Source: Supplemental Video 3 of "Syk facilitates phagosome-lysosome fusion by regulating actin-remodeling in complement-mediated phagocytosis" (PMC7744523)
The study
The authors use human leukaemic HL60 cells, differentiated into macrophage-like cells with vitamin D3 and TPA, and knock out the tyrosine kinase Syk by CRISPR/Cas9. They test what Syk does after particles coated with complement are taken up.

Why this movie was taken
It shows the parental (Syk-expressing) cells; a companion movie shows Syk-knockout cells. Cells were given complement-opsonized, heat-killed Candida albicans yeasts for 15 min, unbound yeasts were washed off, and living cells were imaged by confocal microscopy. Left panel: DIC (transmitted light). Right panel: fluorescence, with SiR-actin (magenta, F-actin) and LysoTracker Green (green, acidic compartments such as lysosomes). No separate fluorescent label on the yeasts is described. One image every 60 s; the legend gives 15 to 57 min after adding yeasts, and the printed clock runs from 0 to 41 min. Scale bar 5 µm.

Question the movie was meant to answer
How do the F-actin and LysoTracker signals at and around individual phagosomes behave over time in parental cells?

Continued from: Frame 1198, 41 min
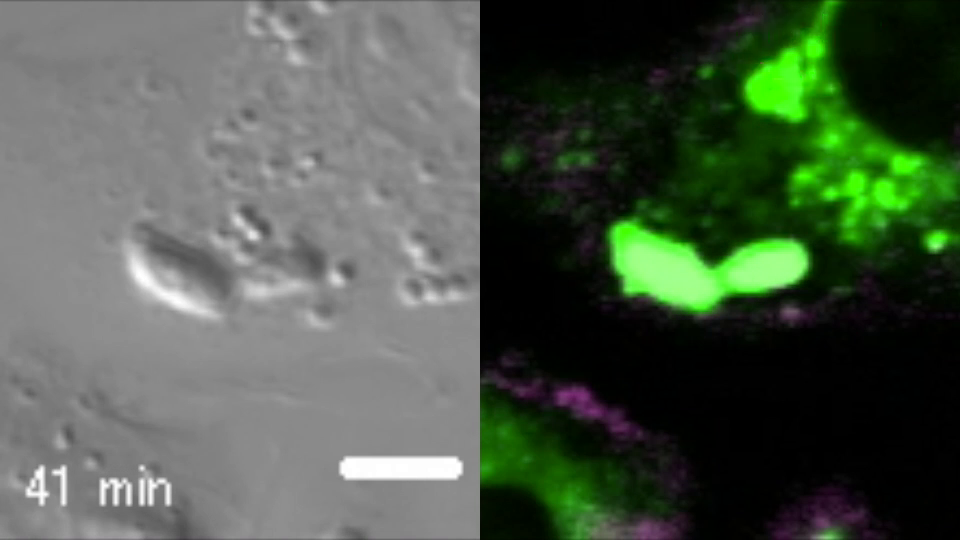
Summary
The macrophage takes complement-coated yeast into an actin-lined compartment and then converts it into an acidic phagosome, probably through V-ATPase pumping and lysosome fusion, neither of which is directly visible. The clock starts about 15 min after yeast addition.

From 0 to 7 min, a smooth SiR-actin shell around the elongated yeast strengthens, partly through probe loading, and its core stays pale. From 8 min an actin strand leaves the yeast's refractile end and by 12 min forms an arc at the macrophage's margin, making uptake more likely. The shell meanwhile turns grainy and loses about 40% of its signal by 12 min. The yeast core then brightens with LysoTracker from 13 min, doubles and levels off by 20 min, while the remaining actin holds steady to 19 min. That actin falls by nearly half between 19 and 21 min and is only traces by 30 min.

An adjoining yeast or bud enters the imaging plane from 20 min, already acidic, and the actin arc beneath it is mostly gone by 29 min. Both stay acidic without a lasting shell to 41 min. From about 31 min LysoTracker also fills a margin around the yeast cores, and later the gap between them. The yeast pair ends up closer to the cell body.

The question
The movie answers this for one phagosome, with support from a second. Around the elongated yeast, actin loss has two steps: a partial loss before acidification (7 to 12 min), then loss of most of the remainder as LysoTracker levels off (19 to 21 min). The lower-left cell's SiR-actin body stays steady through 29 min, so bleaching is unlikely to explain this; a focus change may contribute to the first step. The right-hand lower-edge yeast brightens from 19 to 21 min inside a broad actin collar that fragments by 23 min, but the frame edge cuts it off. The second yeast body cannot be timed.

In the companion Syk-knockout movie, the yeast followed kept an unchanged pale core for the whole recording, and its actin coat disappeared and later returned. This argues that the parental rise is not slow dye entry, but it is one yeast per movie. Closure, lysosome fusion and pH were not measured, and saturation hides late changes in the cores.

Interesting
1. The two touching yeast bodies seem to acidify minutes apart, but the second is out of the plane at first. As it appears, its LysoTracker-to-SiR-actin ratio is already high and does not rise, so the delay is probably a focus effect. They may share one phagosome, as a mother and bud would; confidence in that is low. A membrane marker such as LAMP1, a ratiometric pH dye on the yeast and z-stacks would test it.

2. The first phagosome moves roughly 3 to 4 µm toward the cell body, much of it by 19 min, before and during acidification. This could be dynein transport or cortical actin pulling. I am fairly confident of the movement, less of the mechanism, since the whole cell edge may shift. Tracking with a cell-edge and microtubule marker, then inhibiting dynein or myosin, would test it.

3. Refractile droplets without matching LysoTracker signal reach the yeast's edge from about 4 min and crowd the junction by 38 to 41 min. They may be lipid droplets, whose interactions with phagosomes are reviewed in PMC3390411, or neutral vacuoles there by chance. Confidence is low. A neutral-lipid dye, with contact frequency compared against regions without yeast, would test recruitment.

